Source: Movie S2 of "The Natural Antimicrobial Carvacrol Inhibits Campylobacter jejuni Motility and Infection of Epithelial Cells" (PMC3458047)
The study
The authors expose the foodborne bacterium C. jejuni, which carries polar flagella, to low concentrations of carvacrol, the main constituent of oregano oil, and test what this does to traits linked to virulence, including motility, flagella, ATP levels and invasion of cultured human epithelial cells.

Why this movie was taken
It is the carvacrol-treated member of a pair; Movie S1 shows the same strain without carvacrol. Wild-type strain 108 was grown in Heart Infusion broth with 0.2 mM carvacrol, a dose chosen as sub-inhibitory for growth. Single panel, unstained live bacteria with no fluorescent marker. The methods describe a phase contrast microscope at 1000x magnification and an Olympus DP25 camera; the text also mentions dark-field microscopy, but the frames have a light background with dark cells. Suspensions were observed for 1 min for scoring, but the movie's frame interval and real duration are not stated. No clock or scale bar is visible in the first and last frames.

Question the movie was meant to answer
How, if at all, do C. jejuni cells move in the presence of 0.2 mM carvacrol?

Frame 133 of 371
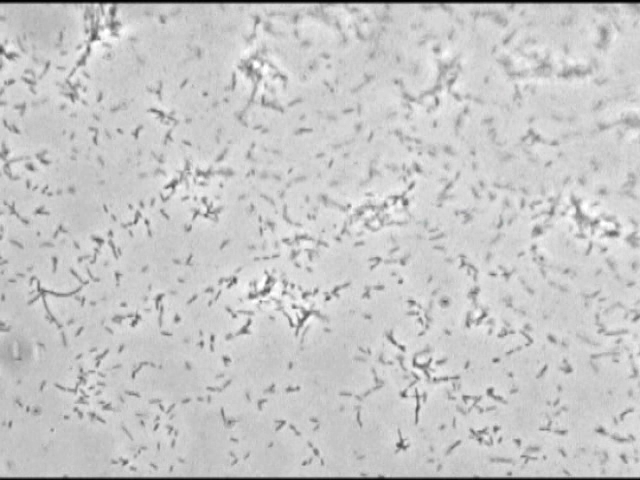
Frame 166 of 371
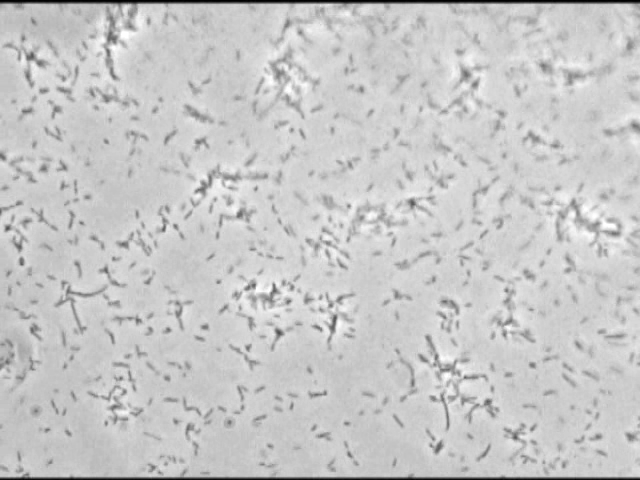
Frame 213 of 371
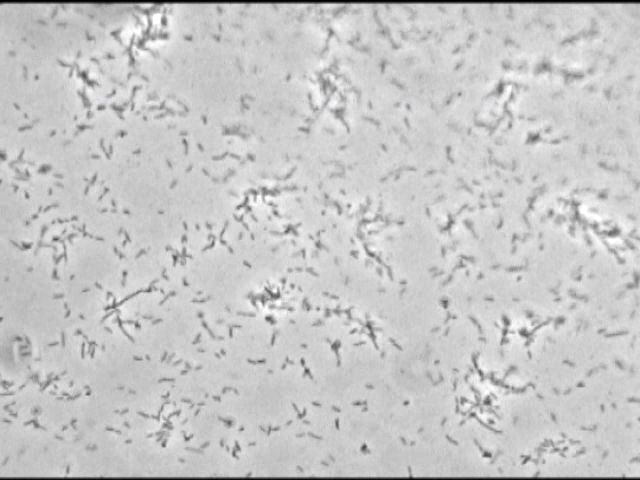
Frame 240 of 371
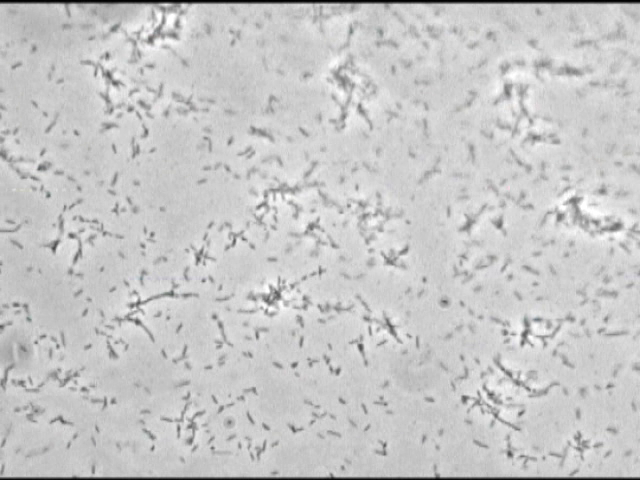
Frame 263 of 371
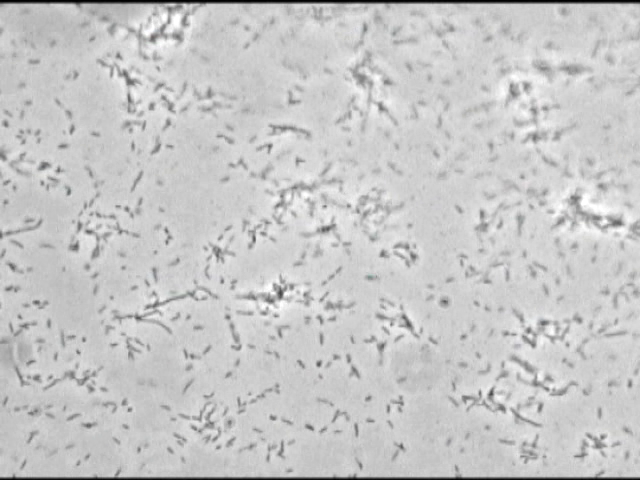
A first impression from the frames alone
A few cells still swim under carvacrol, against or across the drift. Followed frame by frame in the notes, these rods travel along their own long axis for two or more rod lengths, some upstream, while their neighbours drift downstream. Passive drag in one shared flow does not carry a rod upstream. At least a few cells therefore probably keep a filament, a working motor and usable proton motive force. This argues against uniform loss of flagella and suggests cell-to-cell variation in sensitivity. The contact sheets alone are too sparse to show the runs.

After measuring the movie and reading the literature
A few slow swimmers remain under carvacrol
In the one movie meant to show that carvacrol stops Campylobacter from swimming, about 3 in 100 tracked stretches of cell movement are still slow, straight runs along the cell's own length, across or against the drift, while the rest only jiggle and drift.

Campylobacter jejuni swims with a flagellum at each pole. The paper uses this movie to say that strain 108 grown with 0.2 mM carvacrol is non-motile. Most of the movie agrees: cells sit in loose clumps or drift together to the right and jiggle. In the untreated movie rods shift along their axes by up to about 14 pixels in a frame; in the treated movie most shift by less than 3.

What cannot be tested comes first. There is one treated movie, and no killed or motAB cells were filmed, so neither repetition nor the motor can be checked directly.

The first reader said a few rods still swim. With repeated frames removed, local drift subtracted and large single steps excluded, 63 of 1397 tracks make strict straight runs along the rod axis, against 17 sideways; across the stream it is 43 against 1, and truly upstream 11 against 0. The excess persists late in the movie, when drift is slow: 10 against 0 across the stream. Giving every rod its own Brownian motion yields 1.6 runs on average, never more than 7, against 54 seen. Strips of eight runs show isolated rods leaving their start points. So roughly 3% of tracks, not distinct cells, are runs in excess of the sideways control. They are slow, about 1-2 pixels per frame against about 7 for linkable untreated swimmers, assuming equal frame intervals.

The named examples fare less well: 1 of 3 is clear, right of centre. The one above the upper cluster looks like a nearly stationary rod passed by drifting neighbours, and the one under the dark clump is weak. Stuck cells are a general trap, with 69 tracks. A simple persistence test did not separate axial from sideways motion well, 79 against 64 tracks, so shear contributes some runs, and runs are commonest early, when drift is fastest.

Some motors therefore probably still turn. It does not follow that cells differ in sensitivity; uneven exposure or a mixed starting culture would look alike. Retained flagella are not news: the paper's micrographs and blot show them. What it leaves out is that, under its own scoring rule, a minority moving is 'reduced motility' rather than 'non motile'. 'Virtually abolished' and the faint agar halo are consistent with a remnant. Partial loss under carvacrol is known in bulk, and cell-by-cell motor failure is known in E. coli under protonophores.

This is a modest correction to a score, from one movie.

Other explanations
1. Brownian motion with a long tail: against, 1.6 expected and 54 observed; a few weak runs will be this. As the whole explanation, 3%.
2. Shear or depth-dependent drift with rods lined up in the flow: for, strict runs are commonest early when drift is fastest (26 in f1-53, 1 after f319), and persistent residual steps occur sideways too (sign-flip test 79 axial, 64 transverse tracks). Against, the axial excess stays in the low-drift part (cross-stream 10 and 0, upstream 5 and 0). As the whole explanation, 5%; it surely adds some along-stream cases, as the 17 transverse tracks show.
3. Stuck cells that seem to move after drift subtraction: common (69 tracks), and probably the reader's upper-cluster run. Excluded from strict runs by the raw >8 px rule.
4. Identity swaps: seen once, at the start of track 5950. Limiting single steps to 4 or 3 px lowers strict axial tracks from 72 to 63 and 42, but cross-stream stays at 43 and 27 against 1 transverse.
5. Resistant or less exposed cells as the source of the swimmers: possible, cannot be tested here.

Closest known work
Nearest opened: PMC3458047 (source): same cells, dose and movie; reports motility virtually abolished with flagella kept. New here: a count of slow axial runs in its own treated movie.
PMC5403884 (passages opened): sub-inhibitory carvacrol reduces C. jejuni motility in soft agar in other strains, so partial reduction is known in bulk; no single-cell tracking in the passages read.
PMC8406135 (passages opened): protonophores at intermediate dose give two classes of E. coli, with and without working motors, through efflux; same kind of cell-by-cell failure, different organism and agent.
PMC9973297 (search abstract only, not opened): after rifampicin adaptation about 1 in 3 E. coli cells continued to show activity in a motility study.
PMC7332011 (passages opened): C. jejuni swims at about 25 um/s in broth; cells with one paralysed flagellum occur occasionally without carvacrol.

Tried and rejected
Sign-flip test of persistence: came out against a clean reading, since drift residuals make transverse tracks fail almost as often (79 axial, 64 transverse of 885), so it is not used as evidence of motility. Counting upstream direction after drift subtraction: rejected because stuck cells fill it. Fast constant-velocity chains in S2: none, against 47 axial and 7 perpendicular in S1. Decline of runs during the movie as a biological effect: not claimed, because drift falls in parallel; 21 of 39 cross-stream runs are in tracks that begin in f1-62. Checks failed and gave nothing.

